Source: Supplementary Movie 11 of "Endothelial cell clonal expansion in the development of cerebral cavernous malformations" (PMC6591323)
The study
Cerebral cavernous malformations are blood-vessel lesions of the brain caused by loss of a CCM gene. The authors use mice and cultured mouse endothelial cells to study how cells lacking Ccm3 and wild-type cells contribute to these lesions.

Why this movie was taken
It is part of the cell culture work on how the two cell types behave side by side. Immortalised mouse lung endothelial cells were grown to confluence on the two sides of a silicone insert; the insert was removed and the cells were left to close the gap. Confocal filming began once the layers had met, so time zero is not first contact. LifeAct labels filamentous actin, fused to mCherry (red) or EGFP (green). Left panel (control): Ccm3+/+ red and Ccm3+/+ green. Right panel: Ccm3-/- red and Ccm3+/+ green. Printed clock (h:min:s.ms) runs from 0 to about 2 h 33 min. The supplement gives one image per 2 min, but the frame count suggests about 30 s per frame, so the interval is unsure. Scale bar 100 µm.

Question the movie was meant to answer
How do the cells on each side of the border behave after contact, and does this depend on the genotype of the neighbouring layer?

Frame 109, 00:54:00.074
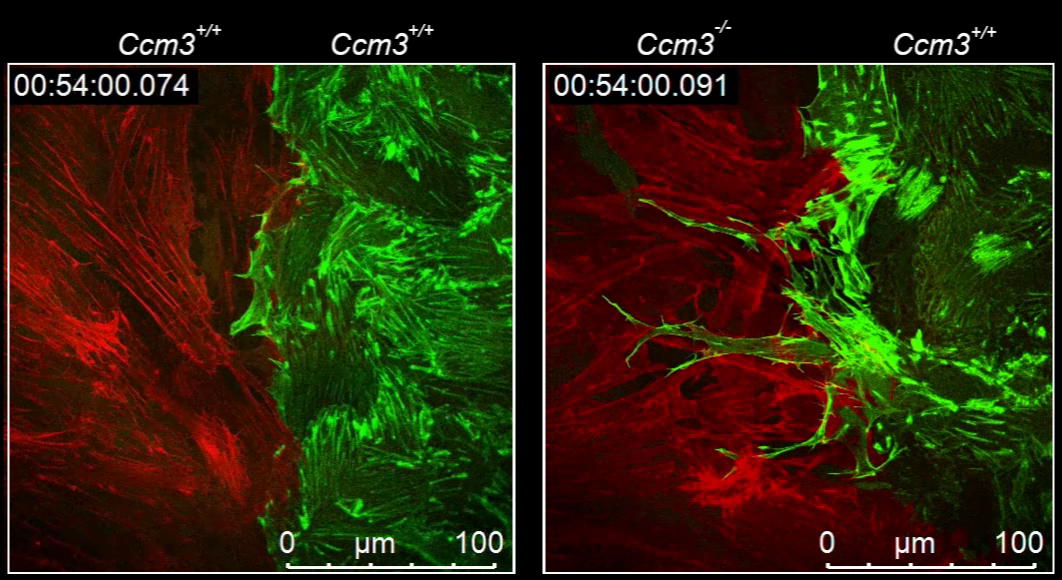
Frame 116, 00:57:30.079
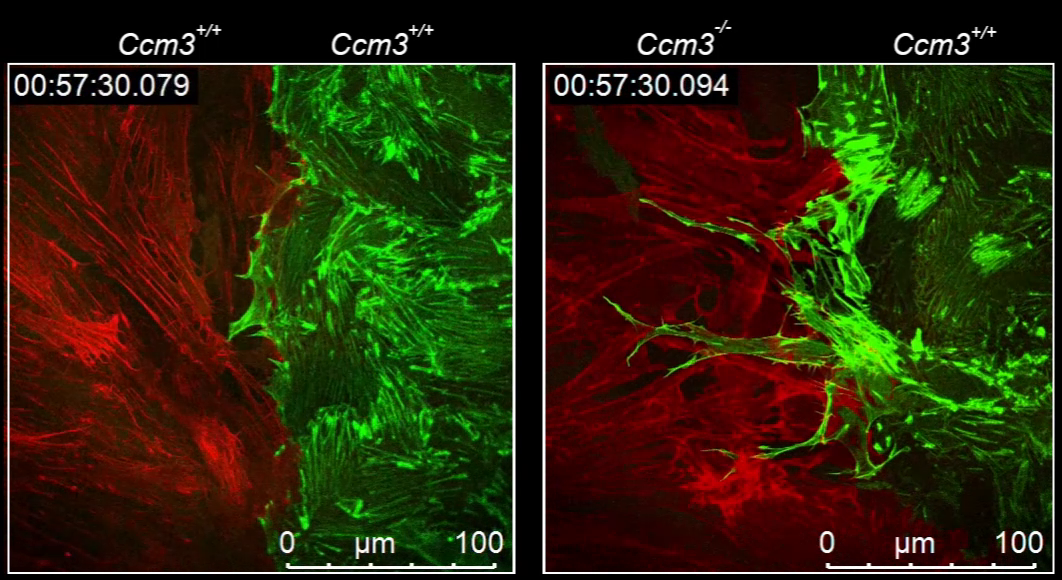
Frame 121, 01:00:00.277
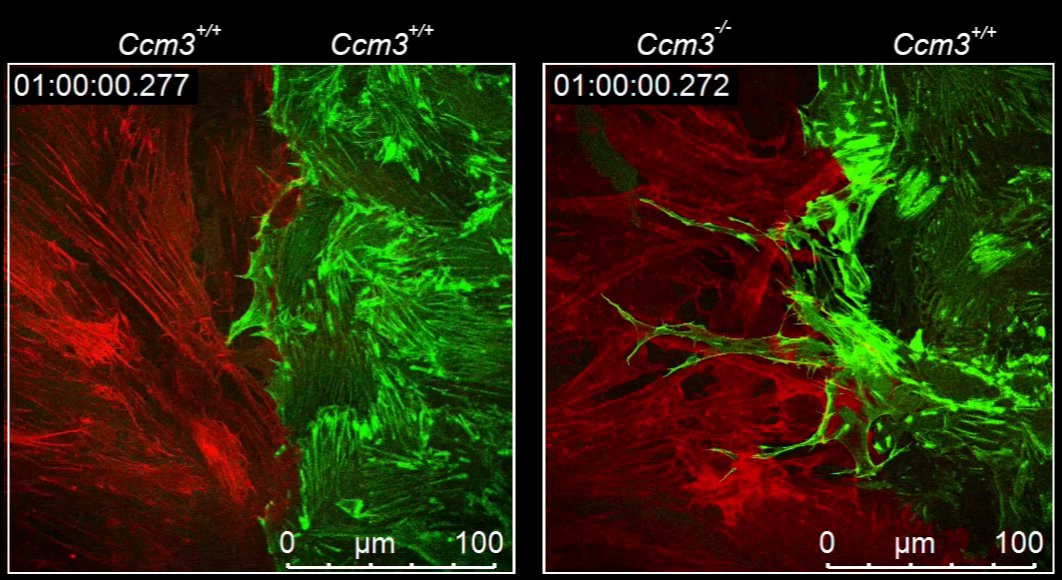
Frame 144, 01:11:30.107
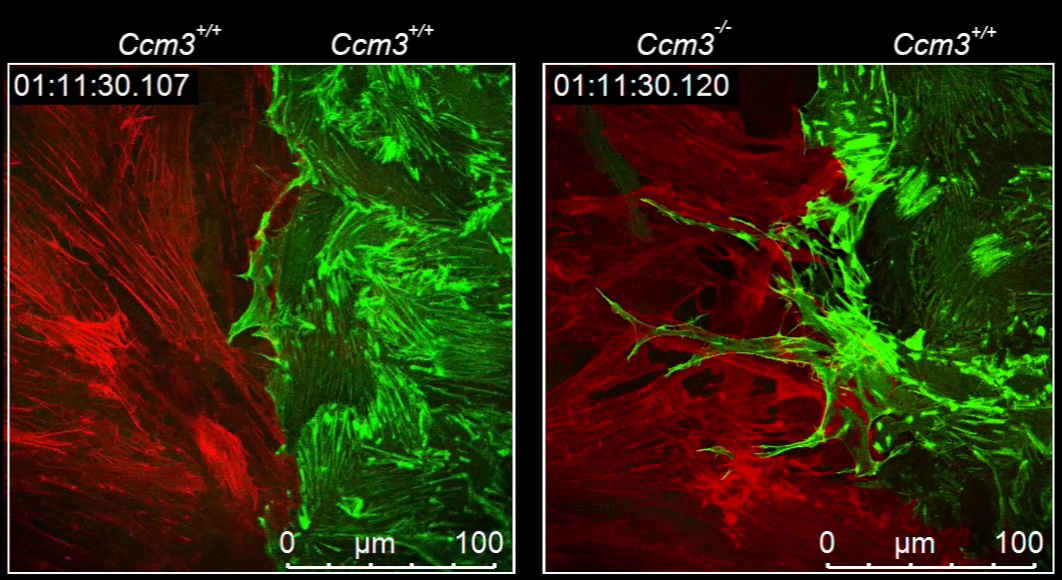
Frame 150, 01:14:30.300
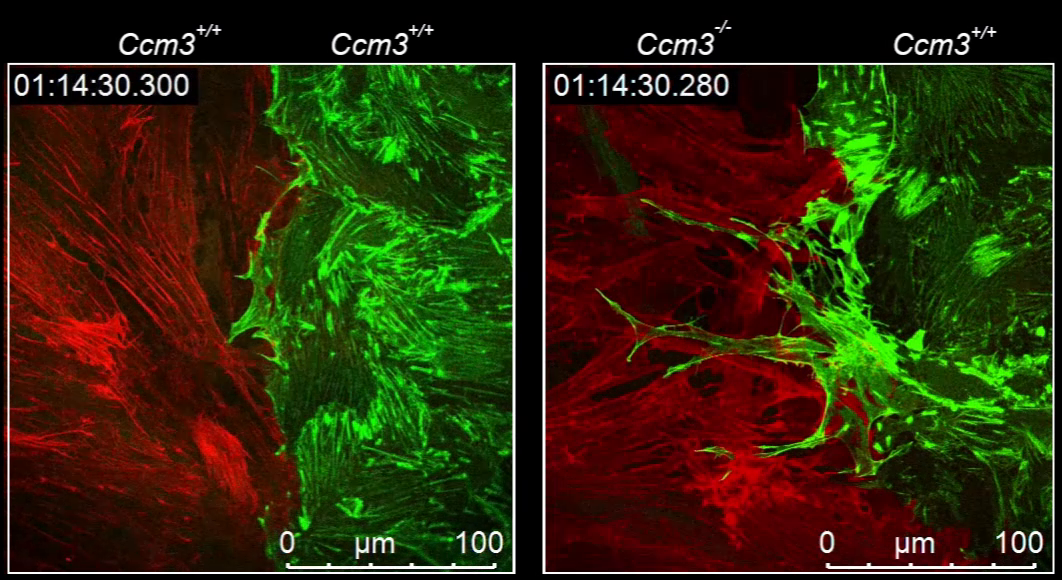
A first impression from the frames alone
The lower process keeps growing after its thick link to the hub thins to a thread. Seen: a stout curved strand joins hub and lower process around frames 88-160. It thins from about frame 193 and is a faint thread, or nearly gone, by frames 242-307. The lower process still extends its spur after frame 203. The hub's lower margin becomes frayed and branched while the strand thins. Inference: the distal part either has its own supply of actin and adhesions, belongs to another cell, or is being pinched off as a fragment. The frayed margin may be the retracted stump rather than new protrusions. Earlier notes treat these as unrelated events.

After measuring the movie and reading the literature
Cell arm keeps growing on a thinning link
In one filmed example, a wild-type blood-vessel cell's arm reaching into the mutant layer grew a new branch while the actin link behind it shrank to a thread that was still unbroken when filming stopped.

What cannot be settled comes first: actin is the only label, so membrane continuity, cell identity, height and cause are untested, and this is one process in one movie.

A wild-type (green) arm lies within the Ccm3-null (red) layer, joined to a bright actin hub by a curved strand. The first reader proposed that the link thins almost to nothing while the arm keeps growing, and that the hub's frayed edge might be a retracted stump.

The thinning is real. Strand signal falls about 88%, from roughly 1150 at frames 110-124 to a mean of 142 at 264-307, while neighbouring edges stay bright. It starts near frame 125, much earlier than stated, and it stops short of disappearance: the weakest point never falls below 13 grey levels above background, against zero on blank paths, and the signal does not decline over the last 43 frames. A second, rear thread does lose its signal, by frame 268.

The growth is real too. A new spur extends about 16 µm between frames 212 and 300, whatever threshold is used. The far arm, however, nearly stalls, and total distal actin falls by about 30% after frame 196. Late growth lengthens the arm without adding actin.

The likeliest account is ordinary. The strand borders a thin green sheet that empties (cover 53% to 0%) as red signal rises in its place, leaving the edge as a cable; the front protrudes locally. Red cells may push in or simply be uncovered. Actin moving from strand to tip is not excluded, since distal actin rose during thinning.

The movie also warns against reading dark gaps as cuts. Actin between the far tip and its shaft was at background in all six sampled frames from 124 to 212, yet the tip advanced about 8 µm and the gap was bridged again by frames 228-236.

The frayed margin is not a stump: it reaches outward about 14 µm beside a still attached strand.

In Movie 10, one similar process lost its link, at about frames 885-893, after most of its advance; the free end then withdrew. So thinning was seen in 2 of 2 processes examined, loss in 1, and growth after loss in none. The control panel has no comparable process, so genotype dependence is untestable.

The paper shows these processes in Supplementary Fig. 8 and reports protrusion, but the passages read do not describe thinning or severing; main Fig. 7 does not show these borders. Protrusions that outlast cell coherence are known in dendritic cells (PMC7265309). What remains is a single endothelial example, short of fragmentation.

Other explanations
(1) Pinching off as a fragment: ~15% that it was under way here. Not shown: 0 of 1 in Movie 11 by frame 307. For: ~88% strand loss, loss of the rear thread, and 1 process in Movie 10 whose link reaches 0 from frame 893 (31 at 877, 6 at 885). Against: continuous thread with no further fall in 264-307.
(2) A separate cell throughout: ~10%. For: nuclei cannot be scored; two base links, one lost. Against: smooth continuity with hub and sheet in frames 1-60.
(3) Fringe as retracted stump: ~5%. Against: the strand stays attached beside it and the fringe advances outward ~14 µm. For: it does follow the start of thinning and later withdraws.
(4) Strand lifting out of focus over the red cell: ~10%. Bleaching is contradicted by steady neighbours, but height was not measured, and a rounded red-ringed structure lies next to the strand.
(5) Actin moved from strand to tip: can coexist with the best reading; cannot tell.

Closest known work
Nearest opened paper: PMC7265309 (keyword passages). Dendritic cells without microtubules or Lfc fail to retract competing protrusions, which keep migrating until the cell ruptures into motile pieces; Lfc-null cells do so in more than 25% of cases. Same: a protrusion advances while its connection to the body fails. Different: perturbed leukocytes in channels or gels, rupture shown. Left as new: one wild-type endothelial example at a mixed-genotype border, thread unbroken.
PMC9166869 (opened, keyword search found no protrusion or live-imaging passages): mixed CCM3-knockout and wild-type endothelium, proliferation.
Abstract or opening only: PMC11378911 (Rho absent in protrusions, active in retractions), PMC5206284 (model of lamellipodial fragments), PMC9786993 and PMC11473597 (retraction fibres and migrasomes).

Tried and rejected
Row-wise strand tracing caught the hub base and gave false widening; replaced by path tracing. A fixed box for the rear thread read near zero in earlier frames because the thread lay outside it; replaced by path tracing. A broken link by 242-307 was rejected against blank paths. The stump reading was rejected by outward movement. Spur values before frame 212 belong to an older tip fragment. Automated Movie 10 tip values after frame 821 hit the crop edge, and distal totals include another process; images in a check were used instead. An unsupported literature identifier and an over-long estimate of the actin-dark period (17 µm advance) in my first draft were removed.

